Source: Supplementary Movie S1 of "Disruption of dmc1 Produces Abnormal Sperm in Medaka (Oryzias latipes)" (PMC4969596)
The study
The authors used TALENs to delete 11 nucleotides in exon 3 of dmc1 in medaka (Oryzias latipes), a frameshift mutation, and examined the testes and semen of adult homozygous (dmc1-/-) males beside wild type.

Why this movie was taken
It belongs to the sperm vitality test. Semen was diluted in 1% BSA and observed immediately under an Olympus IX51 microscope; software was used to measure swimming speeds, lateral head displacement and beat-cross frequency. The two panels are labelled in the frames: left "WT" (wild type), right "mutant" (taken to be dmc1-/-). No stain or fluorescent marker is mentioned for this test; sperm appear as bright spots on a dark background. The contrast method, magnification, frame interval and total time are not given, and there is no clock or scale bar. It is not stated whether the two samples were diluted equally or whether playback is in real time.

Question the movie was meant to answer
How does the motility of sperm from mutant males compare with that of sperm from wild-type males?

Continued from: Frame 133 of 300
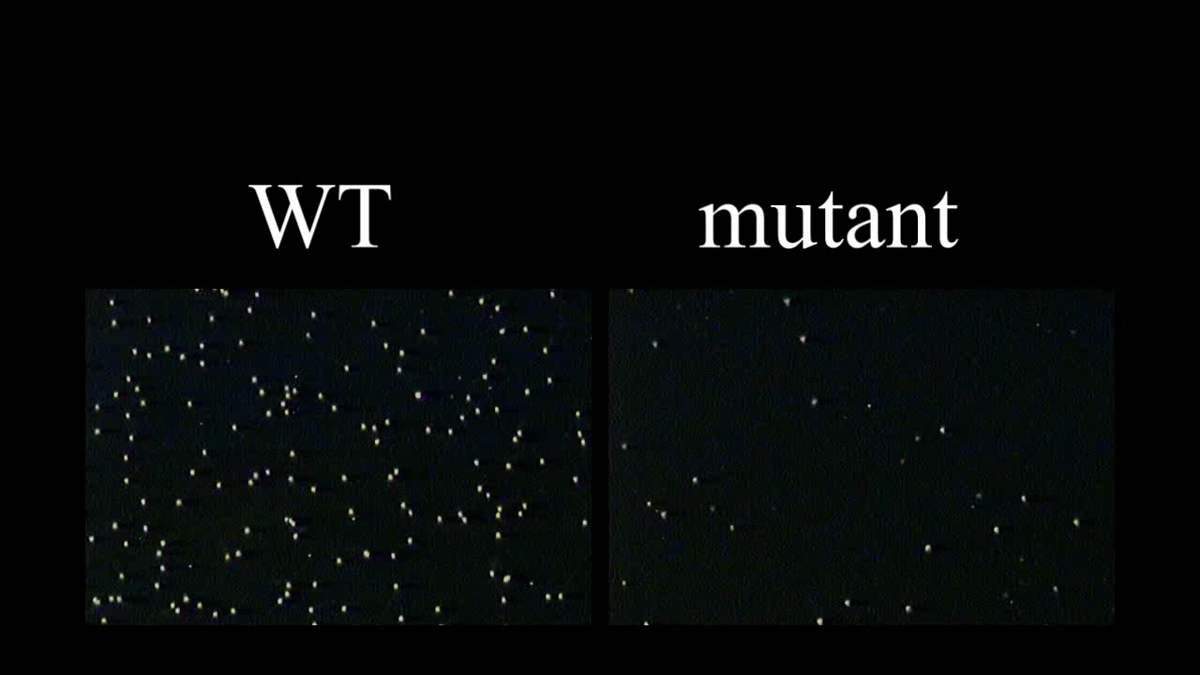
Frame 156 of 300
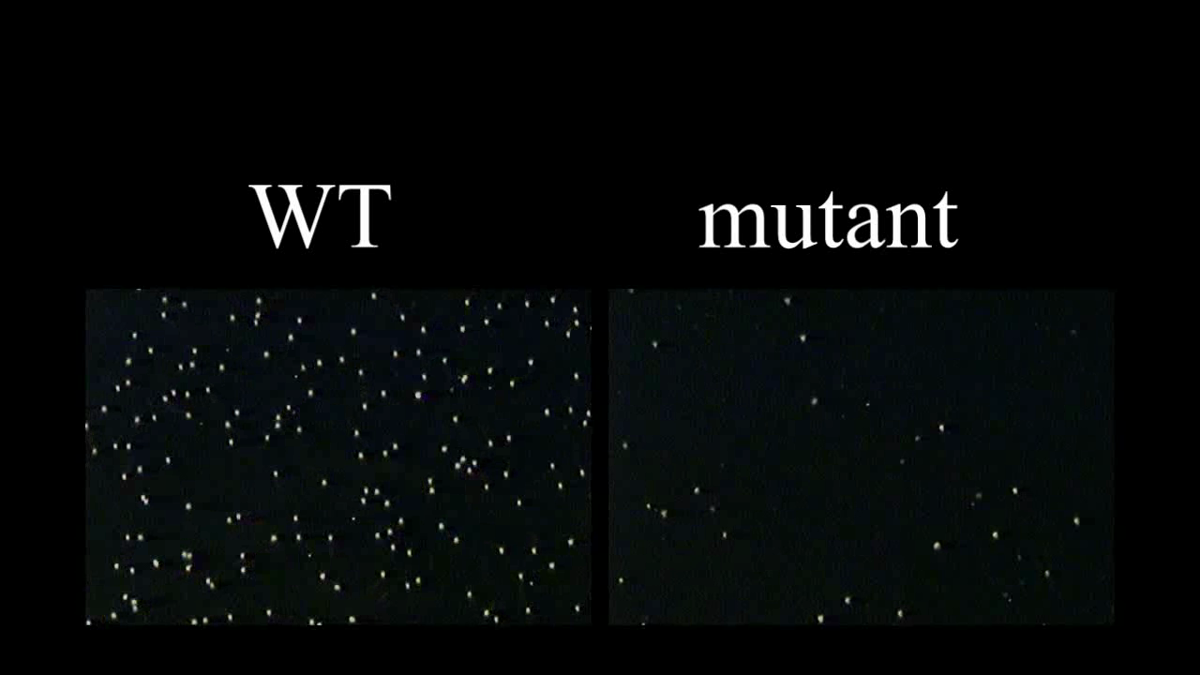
Wild-type sperm are still swimming steadily halfway through the movie, so their axonemes show no obvious loss of power. That is expected in this species: in another study activated medaka sperm lost only about 30% of their motility in half an hour [PMC11208518]. One passes close below the bright stuck head on a nearly straight course; another curves gently and covers only about 60% as much distance. Several heads bunch around the nearly still head in the old oblique row, then at least two depart while it stays put. Close contact therefore still does not trap swimmers, arguing against a generally sticky wild-type sample.

About seven mutant sperm creep in several directions, gaining roughly a tenth to a third of the usual wild-type distance; even the fastest trails the slower wild-type swimmer. Their paths prove to be bent: one creeper has now swung by more than a right angle from its starting heading and others by about half a right angle, all turning in the same rotational sense. Smooth arcs at such low speed imply sustained but slightly asymmetric beating, which passive drift would not give. No still head clearly activates, so delayed activation looks less likely, whereas defective tails, poor energy supply or adhesion remain possible.

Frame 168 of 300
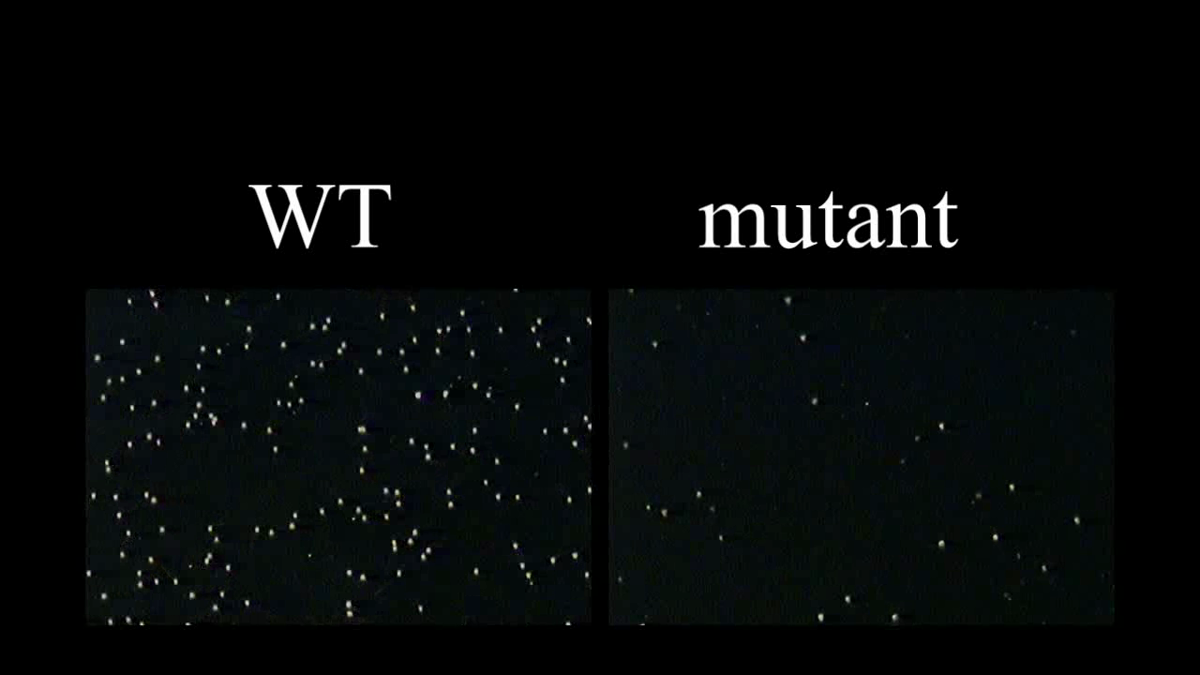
Wild-type sperm still convert axonemal beating into steady thrust. Two come together from opposite sides just beside the bright stuck head, each covering about the same distance, and overlap at the end of the interval, so whether they pass or touch is not yet visible. A third swims almost straight toward the same spot over a similar distance. A slower wild-type sperm also holds a straight course and covers only a little over half as much. Its even progress suggests lower steady power, such as a slower or shallower beat, rather than stopping and starting.

About six mutant sperm creep roughly a sixth to a quarter of the faster cells' distance, and the best makes less than half of the slow wild-type cell's. They point in all four diagonal directions, including opposed pairs. This is the clearest sign so far that they propel themselves, because a shared current would carry them one way. The other bright mutant heads stay fixed, and one near the field's edge dims in place, probably through a change in focus or orientation. No still cell starts swimming.

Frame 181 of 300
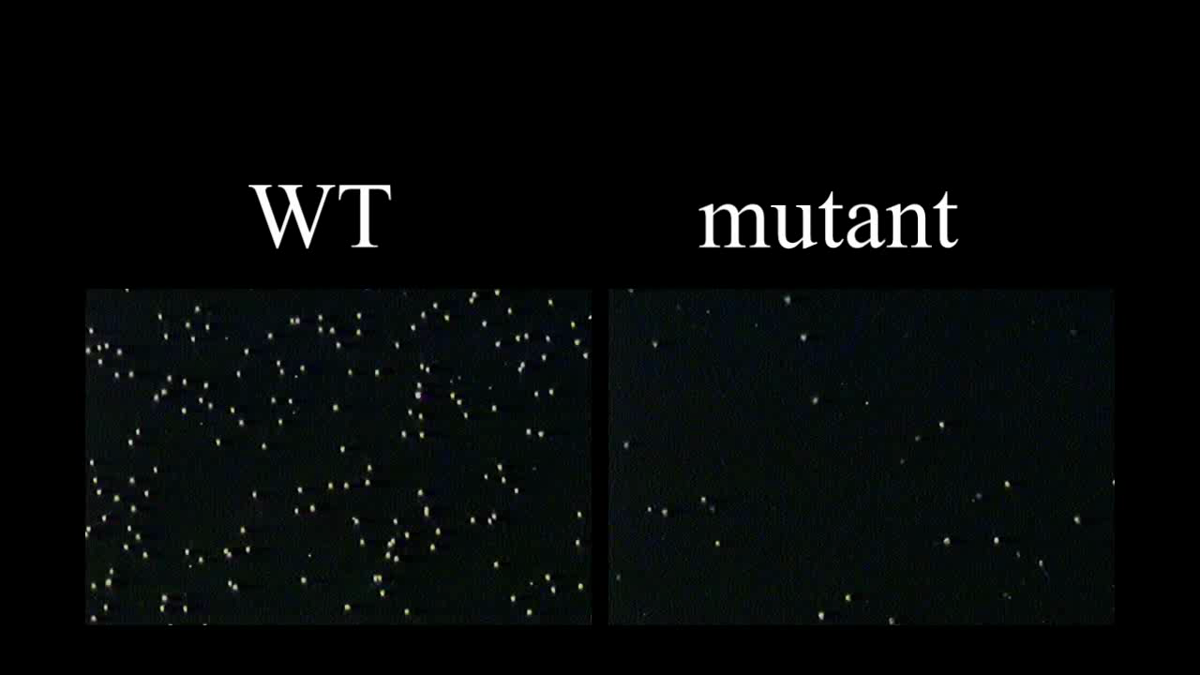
Wild-type sperm pass close encounters without losing thrust. The two that had overlapped beside the bright stuck head separate at once and leave in nearly opposite directions, each on an almost straight course and over about the same distance. They therefore did not stick together or stall. Passing, perhaps at slightly different depths, is likelier than rebounding, though identical heads cannot prove it. A nearby sperm covers a similar distance, while another approaches the stuck head at roughly two-thirds of that pace, again showing variation in beat output among normal cells.

About six mutant sperm creep only a fifth to a quarter as far as the faster wild-type cells, and the best gains about a third of the slower one's distance. Two move in opposed directions past fixed neighbours, so weak propulsion still fits better than flow. Their output shows no clear rise or decline, favouring a persistent defect over delayed activation or early exhaustion. One new head appears at the mutant field's edge, whether swimming or drifting is unclear.

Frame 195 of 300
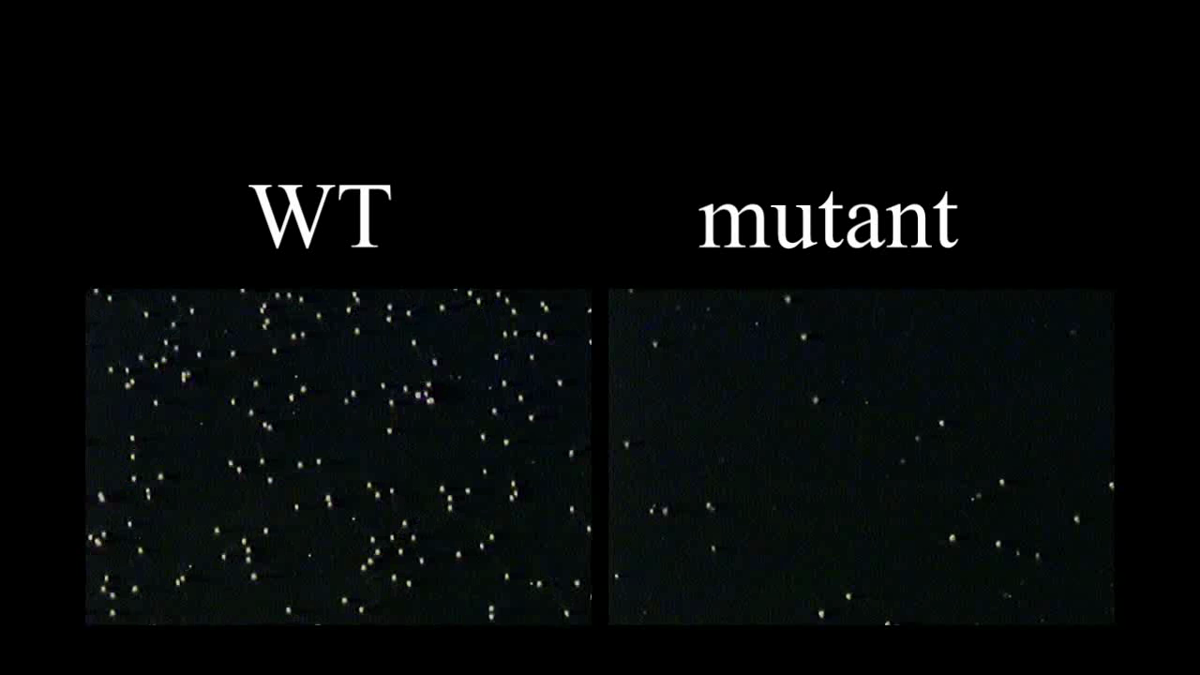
Wild-type sperm go on swimming through crowding, their beating apparently little disturbed by neighbours. Above the bright stuck head, two meet, overlap briefly and part along the headings they arrived on, so passing is far likelier than rebounding. At least three others, one only about half as fast, close in on the stuck head from above and from the side. Meanwhile two just below swim away at full pace, so chance crossing fits better than attraction to it. The newcomers are still clustered there at the end, so brief trapping cannot yet be excluded.

About six mutant sperm creep roughly a sixth to a quarter as far as ordinary wild-type swimmers, the best about half as far as that slow one. One advances until it nearly touches a still neighbour. The head that appeared at the field's edge moves slowly inward, opposite to another creeper, so weak swimming is likelier than shared drift. The bright still heads stay inactive, again pointing to a lasting defect.

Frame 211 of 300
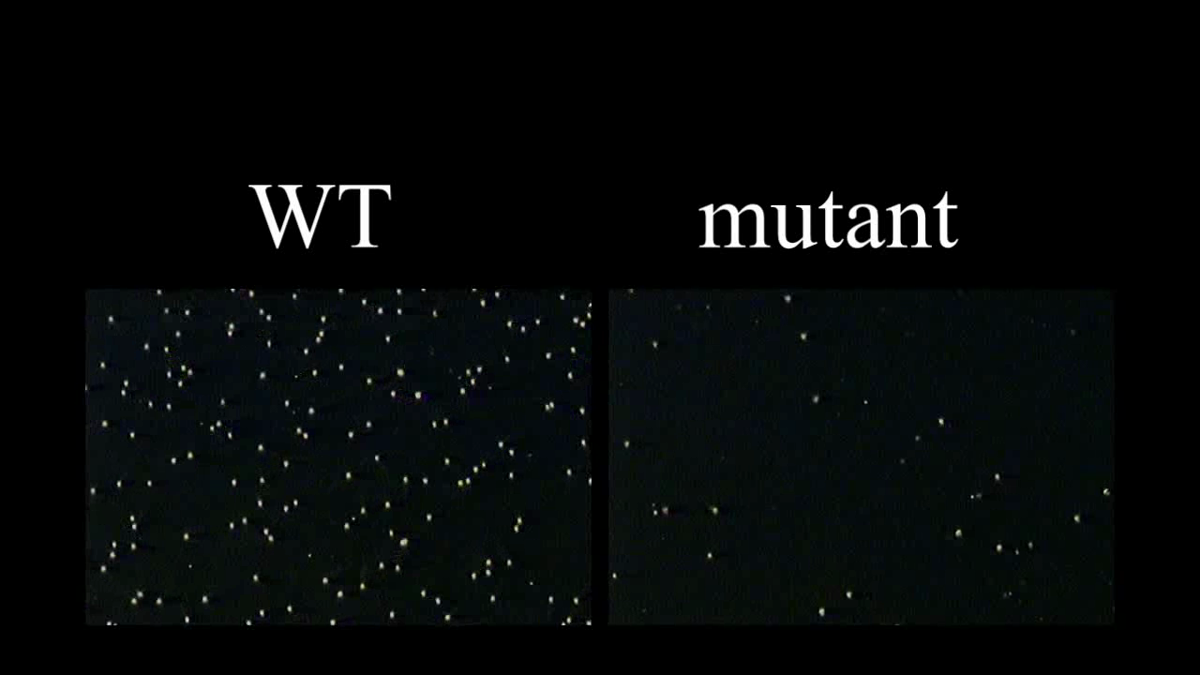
Wild-type sperm leave the crowd around the bright stuck head under their own power, which settles the doubt in my last note: the cells gathered there were not trapped. Two move off side by side along a gently bending path, and a third seems to emerge from behind or over the stuck head and carry on away from it, although identical heads blur exactly which cell that is. Those approaching from above and the side also keep going. The stuck cell itself never shifts, so the gathering was probably crossing traffic rather than attraction or adhesion. Steady flagellar thrust evidently outlasts these contacts.

About six mutant sperm still creep, gaining roughly a fifth to a third of the distance of those wild-type cells. They head along all four diagonals, including directly opposed ones, while bright neighbours stay fixed, so self-propulsion again explains them better than flow. No still head activates. The mutant's weak output therefore remains stable, with neither recovery nor visible exhaustion.

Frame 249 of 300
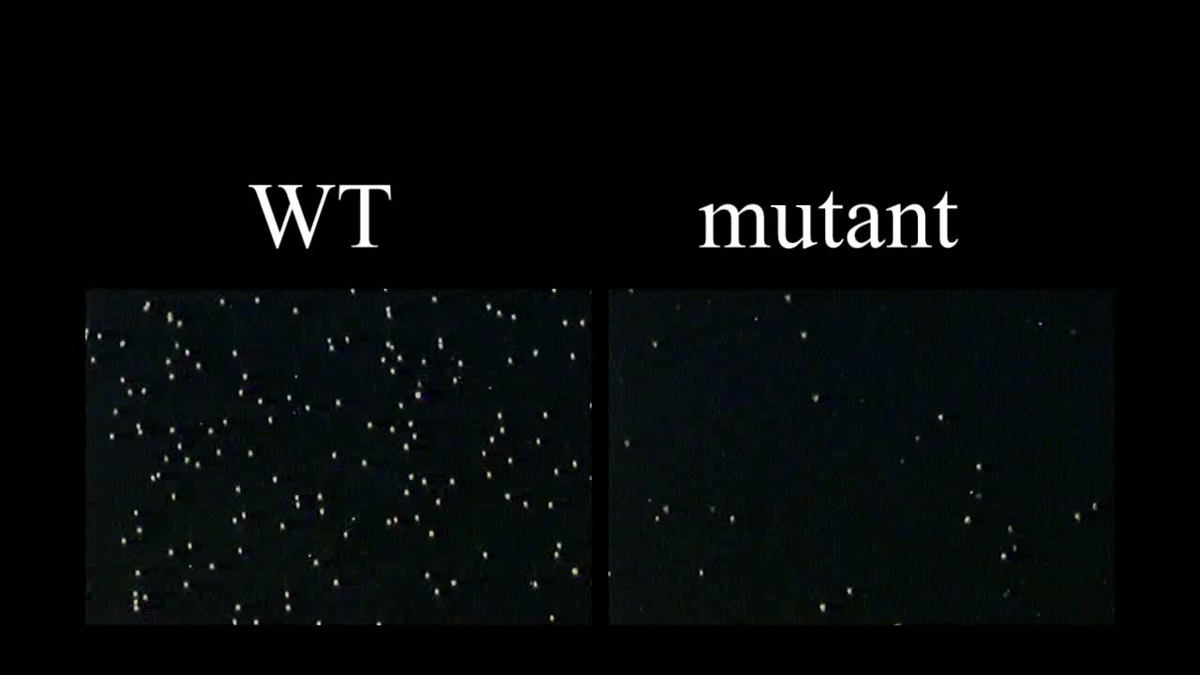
Wild-type sperm keep swimming at nearly constant speed, so their axonemes still show no sign of running short of ATP. Two hold almost parallel courses, keeping their spacing, while a third swims the opposite way past them and covers a little over four-fifths as much ground. All advance in even steps, as regular beating would produce. Other wild-type sperm trace broad or tight arcs, turning either way.

In the mutant, about seven sperm creep in several directions, gaining roughly a tenth to a third of the usual wild-type distance. Their paths also bend, and one steadily curves round by about 20 to 25 degrees more in this interval, so its beat is probably slightly asymmetric as well as weak. One that overlapped a faint still head moves clear of it while that spot stays behind, so even weak thrust can carry a mutant sperm out of close contact. This argues against general stickiness as the main cause of slow swimming.

The bright still heads inch the same way by less than a head-width. Slow drift is probable, which would mean some are unattached but lack effective thrust, though very feeble beating is possible. None clearly activates.

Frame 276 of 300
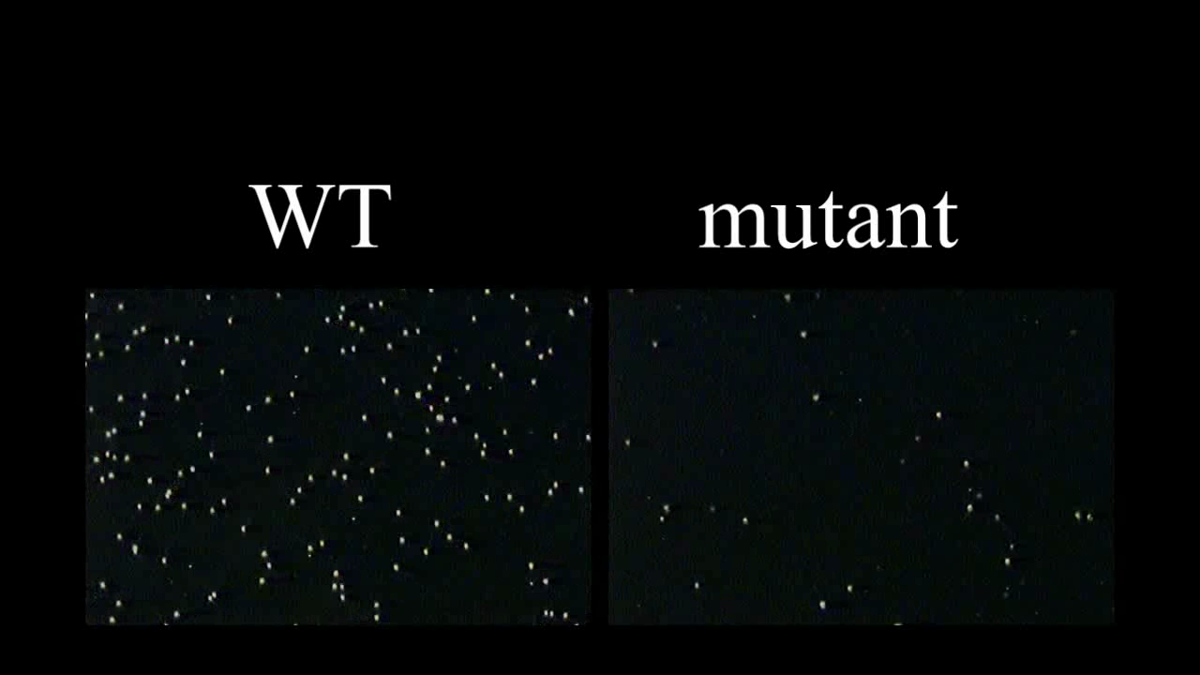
Wild-type sperm still swim with sustained thrust late in the movie, while differing in speed and in how straight they swim. Three leaving the same neighbourhood show this: two travel in file along gently bent paths, keeping roughly the same spacing, while a third veers aside and covers about a quarter to two-fifths more ground. Beat strength and asymmetry therefore probably vary from cell to cell, and the file looks like shared heading rather than coupling. Another sperm swims up to the bright stuck head, overlaps it and appears to continue on the same heading at its earlier pace, so contact again fails to trap it.

About six mutant sperm creep a fifth to a third as far as the slowest of those three, some up, some down, others to either side. One closes on a nearly still neighbour that does not respond. A few other still heads edge slightly in a shared direction, supporting slow drift. No still cell activates, so the defect stays stable.

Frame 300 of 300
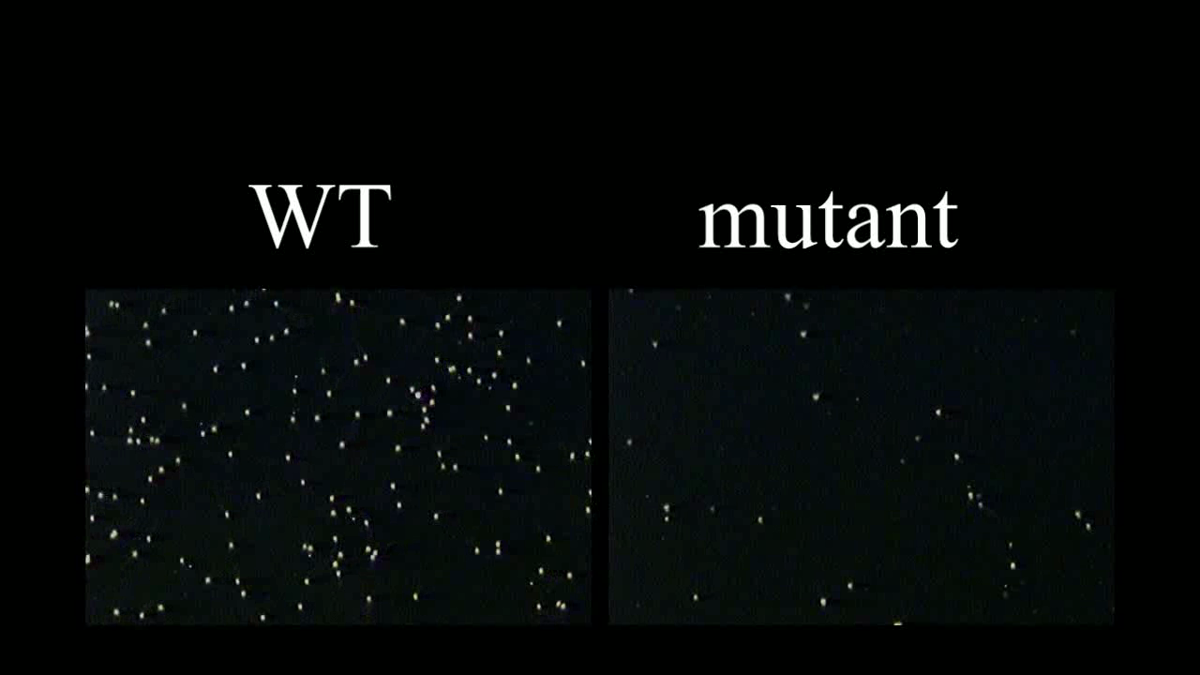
Wild-type sperm end the movie still swimming at full strength. One meets a pair travelling in file the opposite way, overlaps each in turn and emerges on its original heading without losing pace. Keeping that cadence past two cells favours passing over rebounding, so thrust is little disturbed by such encounters. The bright stuck head still has not moved.

About seven mutant sperm keep creeping, gaining roughly a seventh to two-fifths of the usual wild-type distance. They go up, down and sideways, so weak propulsion again explains them better than drift. Over the whole movie they prove to have followed arcs, the most curved swinging through about half a circle, and all bend in the same rotational sense. Wild-type paths bend about as much but to either side, so the mutant's steering is not clearly abnormal; what sets it apart is speed. The other bright heads barely move, except for a slow shared shift, and none activates. A faint head emerges near a still one at the edge, its origin unclear.

Motile mutant sperm are thus fewer and slower, yet some axonemes evidently work. Aneuploidy or malformation after failed meiotic recombination is a plausible cause, but neither chromosomes nor tails are visible. The low count could still reflect dilution, whereas dilution alone would not readily explain the weak swimming.

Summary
A fish sperm swims when axonemal dyneins, powered by ATP, bend its flagellum. The tails are not clearly resolved here, so steady travel of the heads is the evidence for beating. From frame 13 to frame 300, more than four-fifths of wild-type spots swim, on straight or curved paths with independent headings; one circles tightly in the first third. They pass close to one another and to a stuck head without being trapped (clearest at frames 181, 211 and 300). A dozen or so bright wild-type heads hardly advance, and most of them shift slowly the same way. The swimmers do not slow over the movie, as expected, since activated medaka sperm can swim for many minutes [PMC11208518].

The mutant field starts with about two dozen clear spots against about 150 in wild type. About six to eight sperm creep at any time, roughly a quarter of the clear spots, at about a tenth to two-fifths of the typical wild-type distance. They go in opposed directions (frames 120, 168) and along arcs, so flow cannot explain them. Most others are nearly still, and none clearly activates. Some axonemes therefore evidently work, though weakly. Dmc1 acts in meiosis, so aneuploid or malformed sperm are a plausible but unseen cause.

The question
Mutant sperm are markedly less motile than wild type: a smaller fraction swims, and the swimmers are slower. The movie answers this clearly as a qualitative comparison of these two fields. Frames 13 and 37 establish it, frame 133 shows even the best mutant creeper trailing a slower wild-type swimmer, frame 168 shows that creeping is self-propelled, and frame 300 shows the gap persisting. The paper's second movie, a closer view in which some tails show, agrees: dozens of wild-type sperm swim, many in circles, while only two or three mutant spots move.

Beyond that, the answer is partial. Scale and timing are missing, so absolute speeds cannot be derived, and I could not judge lateral head displacement or beat-cross frequency. Unequal dilution could explain the low count. One field per genotype shows neither male-to-male variation nor cause.

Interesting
First, many nearly still bright mutant heads shift the same way, by one to several head-widths between frames 1 and 300, while some spots stay exactly put. Most idle wild-type heads do likewise. Such sperm are probably loose in slow flow and lack thrust, making adhesion a weaker explanation for them. Confidence is moderate, because feeble swimming could look similar. Viability staining, tail imaging and a deliberate gentle flow would test it.

Second, mutant creepers swim along arcs, the most curved turning through about half a circle, with most radii about 6 to 20 head-widths. Wild-type paths have similar radii, about 20 head-widths on average and sometimes far tighter, so beat asymmetry looks ordinary and the deficit is mainly in thrust. That is fairly secure for these few cells. All the mutant arcs I could follow turn in the same sense, whereas wild-type sperm turn either way; swimming beside one glass surface could cause this, but with so few cells it is tentative. High-speed imaging at known depth would show waveform and handedness; reactivating demembranated sperm with ATP would separate energy shortage from axonemal defects.

Third, mutant sperm range from still to creeping, with little visible switching. Each cell's motility may reflect how it was built, perhaps its chromosome content. The stable difference is fairly certain; the link to ploidy is a guess. Separating sperm by motility, then measuring DNA content, chromosomes and tail ultrastructure, would test it.

